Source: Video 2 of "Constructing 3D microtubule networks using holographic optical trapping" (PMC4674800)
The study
The authors develop an in vitro, cell-free method for handling individual microtubules in 3D. Taxol-stabilized microtubules made from porcine tubulin are attached to 2 µm silica beads ("bead handles"), which are coated with a non-motile human kinesin-1 mutant (hKIF5A E237A) that binds microtubules without walking. Holographic optical traps hold and move each bead independently. A microtubule held between two beads is called a dumbbell.

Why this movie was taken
It accompanies the paper's demonstration of network construction. It uses two dumbbells, so four bead handles; at the start one is roughly horizontal and the other roughly vertical in the image. Single-panel, label-free greyscale transmitted-light imaging (the paper favours brightfield) with a 100x objective; no fluorescent marker. Beads are dark discs with bright rims, and their appearance changes with height relative to the focal plane. Microtubules are unlabelled and may be faint or invisible; the traps are not visible. No clock or scale bar is printed; the 2 µm beads give an approximate scale. Frame interval is not stated.

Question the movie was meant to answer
How far can the positions, heights and relative orientation of two trapped microtubules be controlled?

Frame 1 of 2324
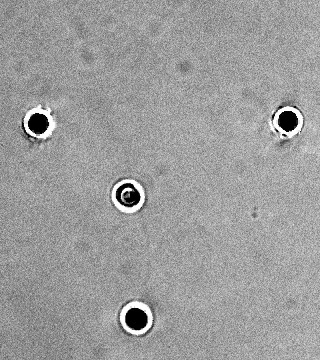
Two microtubules, each held between a pair of kinesin-coated silica beads, are about to be steered relative to one another in a cell-free rebuild of a cytoskeletal crossing. Each filament is a hollow tube of porcine tubulin, stiff over tens of micrometres and kept from depolymerizing by taxol. The E237A kinesin-1 grips the lattice without stepping, so each bead works as a clamp rather than a motor, and any directed movement should come from the traps, with Brownian jitter on top. In cells, crosslinkers and motors set where microtubules cross and at what angle; here the experimenter sets both, and the test is how freely height and orientation can be chosen.

At the start the dumbbells are apart. The upper two handles sit roughly 15 µm from each other, the lower two about 7.5 µm, judged from bead size, and the shorter pair lies wholly to one side of the line joining the longer pair, so the filaments would not cross. The short microtubule is only a very faint line that bows to one side between its handles, so it is probably slack; the long one cannot be made out, and its presence is inferred from the bead pairing. The inner handle of the short pair has a bright-centred core unlike the other three, from a small difference in height or a momentary axial jitter. Ragged edges on the long pair's beads may be bound filament fragments or protein aggregates.

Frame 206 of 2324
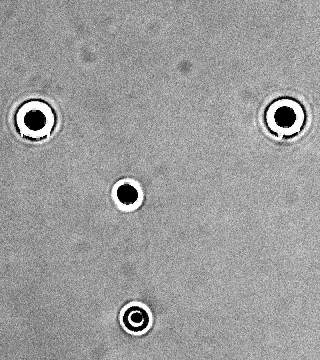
The long microtubule is being moved to a new height as one unit while the short one stays put, the first sign that the two filaments can be placed independently in depth. Both handles of the long dumbbell hold steady at first, then change together: their rims broaden and outer diffraction rings appear and keep growing, quickly at first and then more slowly, as expected if their traps carry them away from the focal plane. The matching rings suggest the filament stays roughly level rather than tilting. Handle spacing stays near 15 µm, so there is no sign that the filament is being stretched or slackened. Whether it goes up or down cannot be read from the rings alone. The likely purpose is clearance, so that one filament can later cross the other without collision.

The short microtubule keeps its sideways bow, a single shallow arc reaching nearly 1 µm from the line joining its bead centres. A filament this stiff should lie straight if unloaded, so its clamps are probably closer together than its free length, leaving it slack or lightly compressed; microtubules in vitro are known to buckle in just such a first-mode arc (PMC3187798). The bright core in the short pair's inner handle comes and goes, and the outer handle shows one too, as expected of small axial Brownian motion near focus.

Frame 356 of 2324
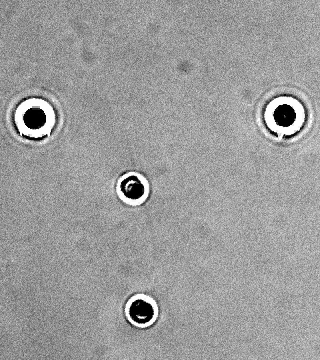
The short microtubule now starts to be carried toward the long one, while the long filament is held at its new height. The long pair's rings first keep growing, overshoot slightly and then settle, so its axial move has paused and the traps are keeping it there.

The short dumbbell stays put for most of the interval. Near the end both its handles shift together by about half a micrometre, toward the long filament and inward along its length. Their spacing and angle are nearly unchanged, so this is translation of the whole dumbbell, with no clear rotation or stretching. The long pair does not follow, which argues against stage drift and suggests that the short pair's two traps are being moved in step. The bow in the short microtubule persists up to the move, so it is still slack. Steady spacing says little about the clamps, since the traps alone could hold the beads apart.

The inner handle is still about 4 µm short of the long filament's line, so no crossing exists yet. The move is probably the start of the approach, with the height offset providing clearance.

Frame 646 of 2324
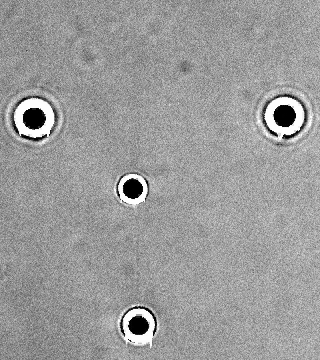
The short microtubule is pulled straight, with its approach to the long one paused. It is still bowed while its handles creep about 0.2 µm further toward the long filament and then change focus together, bright cores giving way to dark centres as the dumbbell is probably shifted axially. Next, around frames 545–560, the outer handle is drawn about 1 µm away and stops, while the inner one follows by only about 0.2 µm. Over that pull the faint curved line between them becomes a straight one and stays so. Spacing grows by roughly a tenth, to about 8.2 µm, and then holds.

Microtubules hardly stretch under trap forces, so the extension takes up slack. A bow this shallow hides at most about 0.3 of the 0.7 µm gained; the rest may come from beads rolling until their clamp sites face each other, from a bow out of the image plane, or from clamp slippage. The inner handle's lag would fit tension passed along the filament, or a small trap move. The handles' rims now differ, hinting at a slight tilt. The long dumbbell stays fixed, and no crossing exists.

Sharp prongs now show on the short pair's rims too, all pointing the same way, so these are probably a camera artefact, unlike the irregular material seen earlier on the long pair's beads.

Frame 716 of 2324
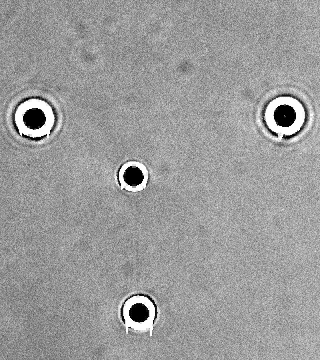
The short microtubule resumes its approach to the long one, now carried as an extended filament between its clamps. The dumbbell holds still for most of the interval, then in a brief late move both handles advance together by about 0.75 µm, the outer one pushing in the same direction as the inner one leads. Spacing and angle stay at their new values, so this is translation along the filament's own axis, probably by stepping both traps at once. The long pair and the faint background specks do not move, which rules out stage motion.

A faint, straight line still joins the short pair's handles during the hold, so the microtubule remains straightened and attached rather than relaxing back into its bow.

The short pair's rims still differ, so any tilt persists. The inner handle remains about 3.5 µm from the long filament's line, with no crossing yet.

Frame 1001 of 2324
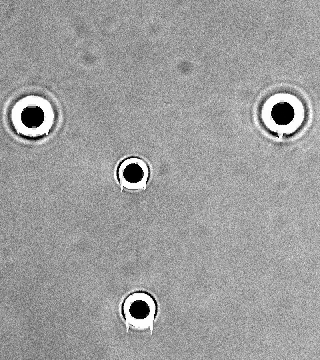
The long microtubule is being moved again, probably to a greater height offset from the short one. The short dumbbell first completes its previous step, with both handles advancing about 0.2 µm and then holding at constant spacing. Its inner handle gains a darker outer ring, so the two rims match better, which suggests that the tilt has been partly levelled.

The long dumbbell then stays fixed until near the end, when both handles' bright rims broaden together and shift about 0.2 µm, away from the short pair and slightly along the filament. Spacing is unchanged and the background specks stay put, so the traps are translating the whole dumbbell rather than the stage moving it. The sideways part could be deliberate or a by-product of axial steering along a slightly misaligned beam.

The extra clearance probably prepares for a crossing, but the inner handle remains about 3.5 µm short of the long filament's line.

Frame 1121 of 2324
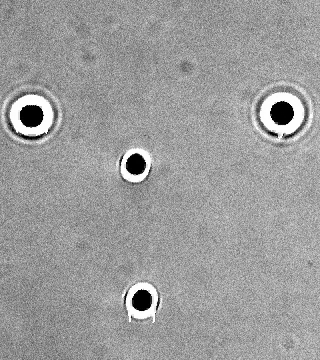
The short microtubule is being carried toward the long one again, and it is probably still moving as the interval ends. Its dumbbell stays put until the last stretch. Both handles then advance together by about 0.55 µm, mostly along the filament with a small sideways component. Their rims are now drawn out along the direction of travel, which fits beads moving during the exposure, so their heights cannot be judged from this frame.

Spacing and angle are unchanged, so viscous drag causes no visible lag between the handles. That fits traps strong enough to carry both beads in step, but does not by itself show that the filament bears tension. Before the move, the short microtubule remains a faint, straight line between these handles.

The long dumbbell's rings widen slightly more early on, then hold, so its second axial move has probably ended. It does not follow the short pair, and background specks stay fixed. The inner handle is now about 3 µm from the long filament's line, still without a crossing.

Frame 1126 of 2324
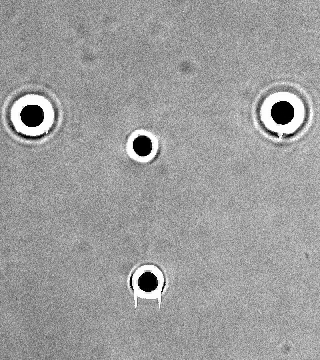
The short microtubule completes the fast step it was making at the last note, which brings it closer to the long one, and then stops. Both of its handles move together by about 1.1 µm within the first three frames, then hold. Their drawn-out rims become round again once they stop, supporting the earlier reading of motion blur. The step runs mainly along the filament, with about 0.4 µm sideways toward the middle of the long dumbbell.

Spacing and angle do not visibly change, so the two clamps have been carried in parallel and any load from drag has produced no lasting slip or rotation. The traps could maintain this spacing alone, however, and the filament cannot be made out between the handles here.

The long dumbbell shows no matching movement or further focus change, so its height is probably held. The inner handle is now about 1.9 µm from the long filament's line, and they do not yet cross.

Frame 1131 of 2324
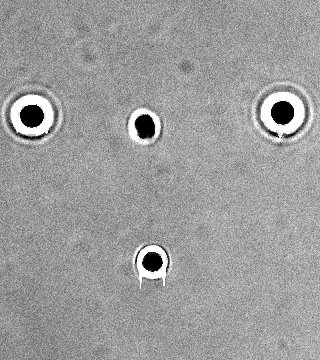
The short microtubule's inner clamp is carried up to the long filament, and its edge now overlaps that filament's line in projection. Both short-pair handles jump about 1.2 µm within a single frame, mainly along their own filament with a slight sideways shift, then hold. Such an abrupt step, with spacing essentially unchanged, fits both traps being repositioned together and the beads following within one frame.

The inner handle's centre is about 0.7 µm short of the long filament's inferred line, less than a bead radius. The microtubule behind it has therefore not crossed, and the height offset is presumably what lets the bead pass.

The inner handle's core is drawn out roughly along the direction of travel while the outer one is round, so motion blur from the shared step does not fully explain it. Residual motion, a change in height or contact with the long filament are possible. The long dumbbell's handles do not shift, but a small bend midway along an invisible filament would go unseen.

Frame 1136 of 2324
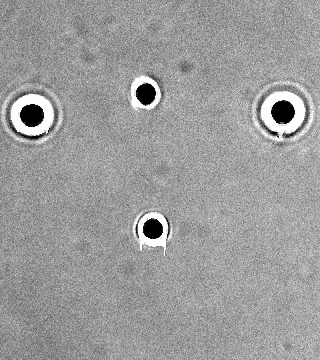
The short microtubule's inner clamp passes across the long filament's line, so the two filaments should now cross in projection at nearly a right angle. Both short-pair handles jump about 1.1 µm within the first frame, which takes the inner one past the line. They advance another 0.75 µm or so over the next few frames, then hold, leaving the inner handle's centre about 1.2 µm beyond it. Spacing and angle barely change, so both traps are probably still being stepped together.

The long dumbbell's handles neither follow nor change focus as the bead goes by, which is what an adequate height offset would allow. It does not exclude a brief contact or a small bend midway along the unseen filament. The inner handle's elongated core is round again, favouring transient motion over a lasting height change or snag. The crossing is inferred from the handles; the remaining vertical gap is unknown, and nothing shows that the microtubules touch.

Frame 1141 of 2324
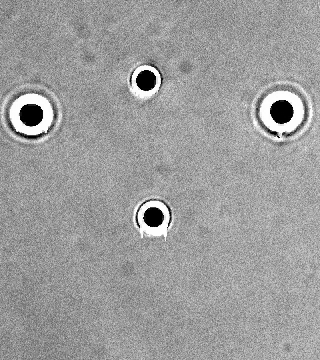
The short microtubule is carried further through the crossing, so its free span rather than its clamp bead should now lie over or under the long filament. Both short-pair handles advance along their own filament by about 0.7–0.8 µm, placing the inner handle's centre roughly 2 µm past the long filament's line. That bead's edge is now about 1 µm clear, and the inferred crossing sits about a quarter of the way along the short filament, still close to a right angle.

Handle spacing grows by only about 0.1 µm, too little to separate added tension from bead jitter. The inner handle regains a thin dark outer ring and the outer handle's becomes more complete, so both probably change height slightly and end more nearly level.

The long pair's handles shift by less than 0.1 µm, with no clear change in focus. The long filament is therefore not visibly dragged along, as expected if the height offset keeps the two apart, though a weak contact could escape notice.

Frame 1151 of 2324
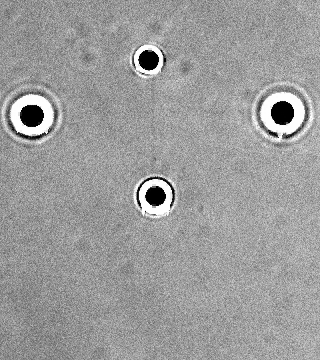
The short microtubule is slid further along its own axis across the long one, moving the crossing toward the middle of both filaments. Both short-pair handles advance about 1.2 µm in roughly equal increments of 0.4 µm, slower than the earlier jumps. The inner handle's centre ends about 3.2 µm past the long filament's inferred line. The crossing now lies about 40% of the way along the short filament and close to the midpoint of the long one, still near a right angle.

Handle spacing stays near 8 µm, so both traps are probably being stepped together. The outer handle's rim widens and its dark ring fills out, while the inner one changes less, so a slight tilt may be returning. The faint line of the short microtubule reappears between these handles, as expected if it has stayed clamped through the crossing.

The long pair shifts by less than 0.1 µm, and not in the direction of travel, so there is no sign of dragging or entanglement. That fits a maintained vertical gap, although a low-friction contact would look the same.

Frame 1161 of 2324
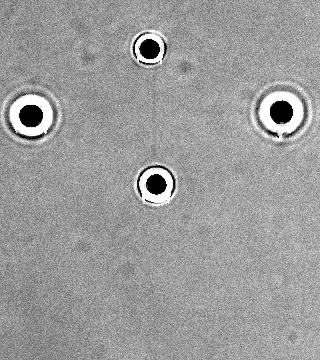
The short microtubule is brought almost to its midpoint over or under the long one, so the pair now forms a nearly symmetrical cross. Both short-pair handles advance together by about 0.7 µm in smaller increments, slowing toward the end as the cross is centred. The inner handle ends about 3.9 µm beyond the long filament's inferred line, with the crossing nearly halfway along both filaments and still close to a right angle.

The short microtubule shows between these handles as a faint, straight and now more continuous line. It shows no obvious kink where the long filament should cross, as expected if the two are separated in height, although light contact remains possible. The long filament is not visible in single frames, probably because it is out of focus.

The inner handle's dark ring fills in, so the suspected tilt has probably lessened. Handle spacing holds, and the long pair moves no more than jitter.

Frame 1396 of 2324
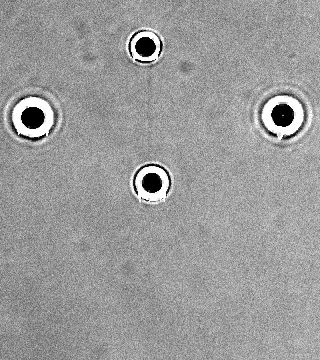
The long microtubule is probably being lowered or raised back toward the height of the short one, now that the cross is formed, so the vertical gap begins to close. The long dumbbell holds still until late in the interval. Both its handles' rims then narrow together as they shift about 0.2 µm, at nearly constant spacing, while background specks stay fixed. This roughly reverses, in focus and sideways direction, the move that I read as added clearance. The sideways part therefore looks more like a by-product of axial trap steering. The rings remain wider than the short pair's, so a height difference probably persists.

The short dumbbell is centred early by overshoot and return: it runs on about 0.25 µm, is backed off about 0.7 µm along its own axis and 0.35 µm along the long filament, then advances again about 0.6 µm and holds from about frame 1200. Both handles keep step and the long pair does not move with either reversal, so sliding the crossing back and forth drags nothing visibly. The crossing sits at the short filament's midpoint. Combined over the hold, both microtubules appear as faint, nearly straight lines between their handles, with no visible sign that either presses on the other yet.

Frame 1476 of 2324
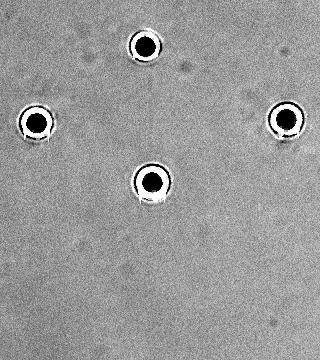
The long microtubule is brought steadily back toward the short one's height, closing most of the vertical gap at the crossing. Both its handles lose their outer diffraction rings and their rims narrow together until they resemble the short pair's, so the filament probably stays nearly level as it moves. Its spacing holds near 15 µm while both handles drift about 0.3–0.4 µm, mainly toward the short pair's outer handle. This drift accompanies the focus change again, which supports my reading of a by-product of axial steering.

The short dumbbell does not visibly shift or change focus, and the faint line between its handles shows no kink while it can be followed, though it is nearly lost at the end. The filaments may now be close or touching, but nothing shows a load passing between them. Matching bead heights cannot settle it: each microtubule may be clamped at a different side of its 2 µm beads, leaving a gap between filaments even when the beads are level.

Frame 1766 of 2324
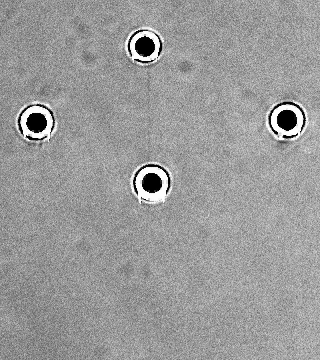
The crossed pair is now held in place, with the traps keeping both microtubules at nearly a right angle and close to their midpoints. All four handles stay within about 0.05 µm of their earlier positions, and their rims show no clear, sustained focus change, so the long filament's return toward the short one's height has probably paused. Small loose particles wander and vanish from view over the same period, a reminder that unconfined objects diffuse freely here while the traps suppress the beads' Brownian motion.

The short microtubule shows between its handles as a thin line, clearest at the end, which shows a filament still clamped and intact better than trap-fixed bead spacing can. The long microtubule, lost in single frames, emerges when the hold is combined: a thin, nearly straight line running from one handle to the other. Both run past the crossing without a kink larger than about 0.1 µm, so any contact is not bending either filament visibly. The gap between them is still unknown.

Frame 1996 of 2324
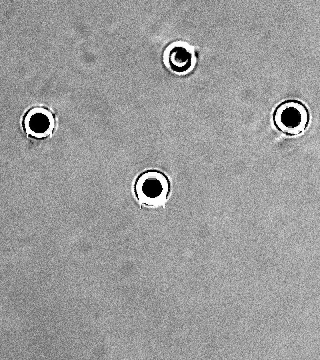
The two crossed microtubules are now moved past each other, and then the short one is swivelled over or under the long one, so both sliding and crossing angle are under test. After the short dumbbell makes a joint advance of about 0.2 µm, the long dumbbell shifts around frame 1900 by up to 0.3–0.4 µm along its own axis, then returns part of the way. Its handle spacing grows by about 0.15 µm, or 1%, and stays so, which suggests that a little slack is removed or a clamp slips. The short dumbbell's handles do not move as the long filament slides across it, so the two are not firmly linked at the crossing.

Later the short dumbbell's inner handle swings by roughly 2 µm along the long filament, while the outer handle mainly backs off by about 0.5 µm. The inferred axis turns about 15°, taking the crossing from near 90° to about 75–80°, still near both midpoints. The long dumbbell does not follow. The inner handle's core is now off-centre and bright while the outer one's stays dark, suggesting that the short dumbbell also tilts in depth; the slightly shorter projected spacing fits tilt or slack. A dark speck beside the inner handle, probably trapped debris, could distort that core.

The short filament is a clear straight line before the swing but not visible along its new line, so its attachment after rotation is inferred.

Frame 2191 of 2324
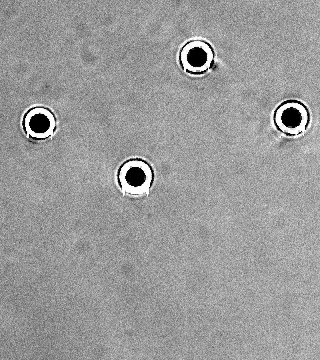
The short microtubule is turned further across the long one in two separate moves, taking the inferred crossing angle from about 77° to 62°. Its inner handle first finishes the swing, going about 1 µm further along the long filament, so the rotation was still under way at the last note. After a long hold, the outer handle moves about 1.2 µm, mostly the opposite way along the long filament and partly toward it. That arc-like path keeps handle spacing near 8 µm, and the opposing shifts leave the crossing near both midpoints.

The inner handle's off-centre bright core gives way to a dark centre and ring like its partner's, so the depth tilt I suggested was transient, perhaps accompanying the swing. The dark speck travels with this bead, so it is probably bound or co-trapped.

Throughout the hold the short microtubule can be followed, when its frames are combined, as a faint line along the new axis between its handles, so it has turned with its clamps rather than detaching. The long filament stays nearly straight, with no kink at the crossing, and its handles show no lasting response, giving no sign of coupling. Whether the two touch is not shown.

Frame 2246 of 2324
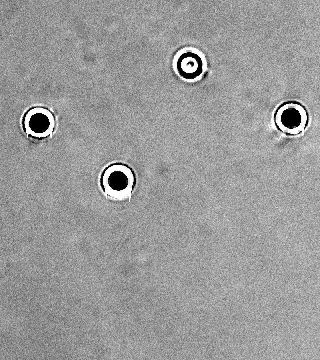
The short microtubule finishes its turn across the long one and is then probably tilted in depth, so its orientation is being changed in three dimensions. Its outer handle moves quickly by about 0.6 µm along the long filament, then creeps further, taking the inferred crossing angle from about 62° to 57°. Most of the rotation comes early; later both handles shift mainly together, leaving the crossing near the filament midpoints.

The inner handle then changes focus in stages: its outer dark ring fades, the speck beside it sharpens, and finally its core turns bright. The outer handle changes much less, which points to one end being raised or lowered. Spacing stays near 8 µm, but a tilt of under a micrometre would shorten it too little to see. This second focus change makes deliberate axial steering more likely than the passing side effect I suggested.

The long dumbbell does not follow, giving no sign of coupling. Before the focus change the short filament is faintly traceable from the outer handle across most of the gap, along the new axis, so it is still attached there; it is lost once the inner end leaves focus.

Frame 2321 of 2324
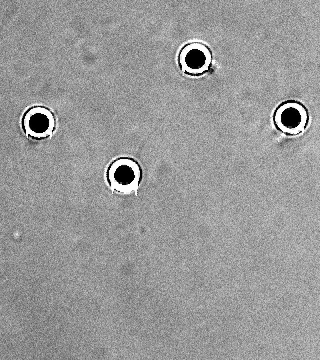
The short microtubule's depth tilt is increased and then apparently reversed, leaving it re-levelled across the long one as the movie ends. Its inner handle first moves about 0.5 µm back, roughly toward its partner, and its core becomes strongly bright, while the outer handle shifts less and stays dark. Handle spacing shortens from about 8.2 to 7.8–7.9 µm and stays short for some 20 frames while the beads are nearly still, so this is a held state rather than residual motion. A filament of fixed length tilted by roughly 15°, one end about 2 µm above the other, would look this way, although slack could also contribute. The streak below the bright core is probably a camera artefact.

Both handles then advance together by roughly 0.7–0.9 µm along the filament, the inner core turns dark again to match the outer one, and spacing returns to about 8.2 µm. They hold from about frame 2277 to the end, with the inferred crossing still near 57–60° and both midpoints.

During that hold the short microtubule is faintly traceable as a straight line between its handles, so it has stayed attached through turn and tilt. The long dumbbell never follows, so there is no sign of coupling. Together, the moves show independent control of bead position, apparent height and crossing angle; whether the filaments touch remains unresolved.

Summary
Each microtubule is clamped at both ends by kinesin-1 that grips without stepping, so the traps supply the directed motion and the filament should follow its two beads. No clock or frame interval is given, so times are frame numbers; lengths are scaled from bead size and are approximate. By frame 206 the long dumbbell had been shifted in height, and around frame 1001 it was shifted further, probably for clearance. The short microtubule began bowed and was pulled straight around frames 545–560, its dumbbell lengthening by about a tenth. It then advanced in steps, and its leading clamp passed the long filament's line by frame 1136. By about frame 1161 the crossing lay near both midpoints at nearly 90°, and a small overshoot was corrected by 1200. The long dumbbell returned toward the short one's height by frame 1476, and the cross was held to about 1766. Around 1900 the long dumbbell was slid slightly along its axis, and the short one did not follow. The short dumbbell was then swivelled to about 57–60° by frame 2246, tilted in depth, and apparently re-levelled by about 2277. The long dumbbell never visibly followed.

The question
The movie answers this partly. For the bead handles, control is clear: the short dumbbell's inner clamp ends about 9 µm from its start (frames 1 and 2321), passes the long filament's line (1131–1141), and turns by about 30° (1766–2246). Height is controlled too, since the long pair's rings grow by frame 1001 and shrink by 1476 while the short pair changes little, and one end of the short dumbbell changes focus alone (2241–2273). Heights in micrometres, and their direction, cannot be read directly from the rings. The microtubules follow their handles: when still frames are combined, both appear as faint lines between their beads, and the short one is still there on its turned axis at the end. Limits of control were not tested, and contact remains unresolved.

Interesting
First, the short dumbbell's spacing rises from about 7.5 to 8.2 µm as the filament goes from bowed to straight, so slack removal is seen. The bow is too shallow to supply the whole gain, so bead rotation, an out-of-plane bow or clamp slippage probably adds the rest. I favour bead rotation, with moderate confidence. Marked beads with trap-force readout would separate these.

Second, the long dumbbell does not respond to crossing or swivelling, nor the short one to the sliding near 1900, even with bead heights nearly matched, and neither filament kinks at the crossing. Either a gap remains or bare lattices slide past with little friction; I cannot choose. Lowering one filament until force rises, then repeating with a crosslinker such as PRC1, would test this.

Third, the short dumbbell's spacing dips by about 3–5% when its inner handle's core turns bright (near 2017 and 2249–2269), then largely or fully recovers. A tilt of about 15° during the longer, later dip, or slack, would explain it; confidence is moderate for tilt. Calibrating ring pattern against bead height would give the tilt directly.

